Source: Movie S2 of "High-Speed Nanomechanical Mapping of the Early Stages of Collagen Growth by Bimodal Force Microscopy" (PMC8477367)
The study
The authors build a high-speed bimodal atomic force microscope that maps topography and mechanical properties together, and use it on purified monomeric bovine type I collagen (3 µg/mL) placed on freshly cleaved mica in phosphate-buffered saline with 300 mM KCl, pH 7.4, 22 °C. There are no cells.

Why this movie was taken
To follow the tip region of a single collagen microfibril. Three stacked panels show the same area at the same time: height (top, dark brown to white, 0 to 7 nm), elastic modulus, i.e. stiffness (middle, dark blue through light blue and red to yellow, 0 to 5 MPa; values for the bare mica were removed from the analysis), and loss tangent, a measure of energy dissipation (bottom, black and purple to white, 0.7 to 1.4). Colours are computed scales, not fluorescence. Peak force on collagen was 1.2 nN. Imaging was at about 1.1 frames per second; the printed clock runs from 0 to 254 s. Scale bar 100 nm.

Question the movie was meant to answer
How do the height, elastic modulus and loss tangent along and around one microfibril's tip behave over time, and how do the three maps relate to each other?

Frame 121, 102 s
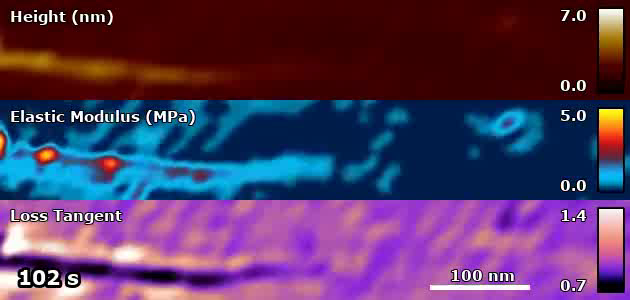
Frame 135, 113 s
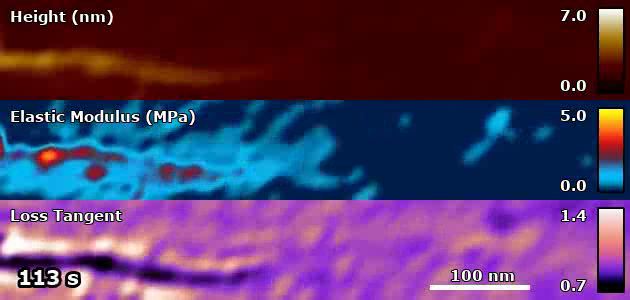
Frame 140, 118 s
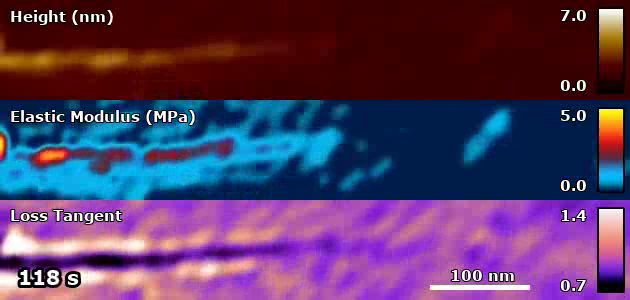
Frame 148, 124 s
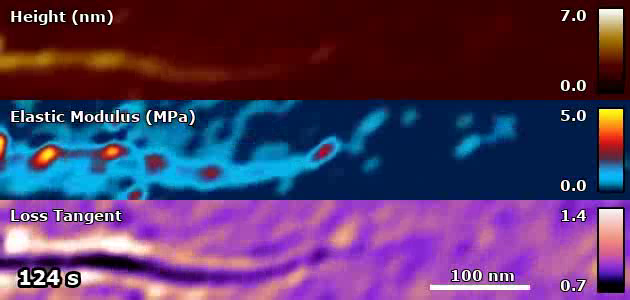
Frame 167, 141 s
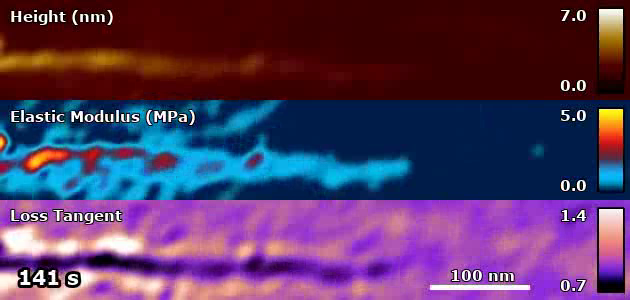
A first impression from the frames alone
Distal segment switches between two discrete tracks and back within about 10 s. Frames: the low-loss line and height move to a path 20-30 nm across by 118 s and return by 124 s. At 115 s and 123 s both paths appear weakly together, and the segment is not swept through intermediate positions. Inference: either a flexible end hops between two adsorption tracks on mica, or two strands share a fork and alternate in visibility. Coexisting lines could be averaging of a fast flip. A two-state search would be a way for a tip to find a docking register.

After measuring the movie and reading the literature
Growing collagen tip jumps sideways and returns
The thin end of one growing collagen strand moved about 25 nm sideways on the mica surface for roughly six seconds and moved back, once in the movie, and the brief double image is best explained by frames averaged together in the video rather than by two strands.

First, what could not be tested: raw scan lines, trace against retrace, and force or salt series are not in the files, so the cause of the motion is open.

The motion itself is real but single: one out-and-back excursion of one strand in 300 frames, in one of four movies. A search of the whole movie for paired dark lines found no second bout. The outer part of the strand lies at one position until frame 134, fades into a line 22-25 nm to the side, is wholly there at 142 (about 119 s), and is back by 148. Height and stiffness agree. The proximal strand does not follow it back, so drift is not the cause.

The double image is best explained by video processing. Background noise indicates a running mean of 7-9 frames. The signature is weaker than ideal and was almost invisible before smoothing, but the same test finds a clear three-frame mean in Movie S4. The Methods do not mention it. A forward model with one jump out at frame 135 and back at 142 fits much better with averaging than without (rms 0.044 vs 0.071), and implies a stay of about 6 s. Slow sweeps fit badly (0.066 or more), but a passage lasting about two frames fits nearly as well (0.049). The upper position was taken from the event itself, which makes that fit partly circular. Two permanent strands are contradicted because each line vanishes in turn.

'Two discrete tracks' goes too far. The gap is about two raw pixels, the return is less clean than the exit, the segment later lies inside the gap (frames 161-166), and it settles at a different position. A docking search is therefore not supported.

The likeliest cause is a soft tip that loosened, moved and stuck again. The authors estimate thermal tip movements of about 40 nm and say these help strands explore mica. Adhesion for seconds is inferred, not seen. Help from the probe, at 1.2 nN on collagen and 18 nN on mica, remains possible.

Figure 2 shows this tip in snapshots with changing bends and no jump; Figures 3-5 and supplementary Figures S1-S5 do not show it. Movie S3 tips veer, without this hop. My searches found no report of it in collagen. The nearest paper I opened is the source itself. What is left as new is one measured example of motion it already describes, and a warning that the movie appears time-averaged.

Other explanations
(1) Two permanent strands sharing a fork: lower line has zero integrated deficit at 142 and upper zero from 148. About 3%. One strand dissolving while another forms, twice: needs coincidence; about 5%.
(2) Fast flipping averaged into two lines: not needed; interrupted dwells fitted no better. Flips shorter than a frame are untestable and the less clean return leaves room. About 10%.
(3) Quick continuous sweep: about 2 frames fits only slightly worse (0.049 vs 0.044), 4 or more frames much worse. 'Not swept' is shown only at about 2 s. About 20% that the passage took 1-2 frames.
(4) Probe dragging: 1.2 nN on collagen, 18 nN on mica. Scan axis unrecoverable, trace and retrace averaged. The authors say AM-mode topography was identical but that force may alter growth. About 30%.
(5) Drift: the proximal strand does not return with the distal part. Under 3%.
(6) Docking-register search between two preferred tracks: one excursion, later occupancy of the gap, and a different final position speak against it. About 7%.

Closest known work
Nearest: PMC8477367 (opened, the source): same movie, same idea that a soft tip explores mica by thermal fluctuation. Left as new: one measured out-and-back move with approximate size, dwell and speed limit, and the averaging warning.
PMC2951901 (opened, keyword passages): 1 frame/s HS-AFM of lithostathine protofibrils on mica; growth, zipper-like association, end-to-edge contact; no two-position hop in the passages read.
PMC12912973 (opened, keyword passages): hydrophobin rodlet ends alternate growth and pause; two-state but along the axis.
PMC13463538 (abstract only): adsorbed collagen contours reflect quenched nonequilibrium adsorption on mica; static. PMC11476711 (abstract only): amyloid-beta 25-35 fibrils oriented on mica; orientation, not hopping.

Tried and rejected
Deconvolution with N=7, 8, 9: oscillates with the window period even in stable stretches, so not used; replaced by a forward model. Unsmoothed noise autocorrelation: difference dip only -0.07, presumably masked by compression (inference). Far-field speck durations: 3-18 frames, no window. Warm-up noise test: nothing in the main movie. Fast-scan axis from noise: inconclusive. Integrated deficit falls from about 2.9 to 1.8-2.2 during the event; a threshold-clipped 50:50 mixture predicts an even larger fall (1.23), so it does not favour extra strands, but it also means the mixture model does not match quantitatively. Second hop at 155-170: irregular intermediate positions instead.

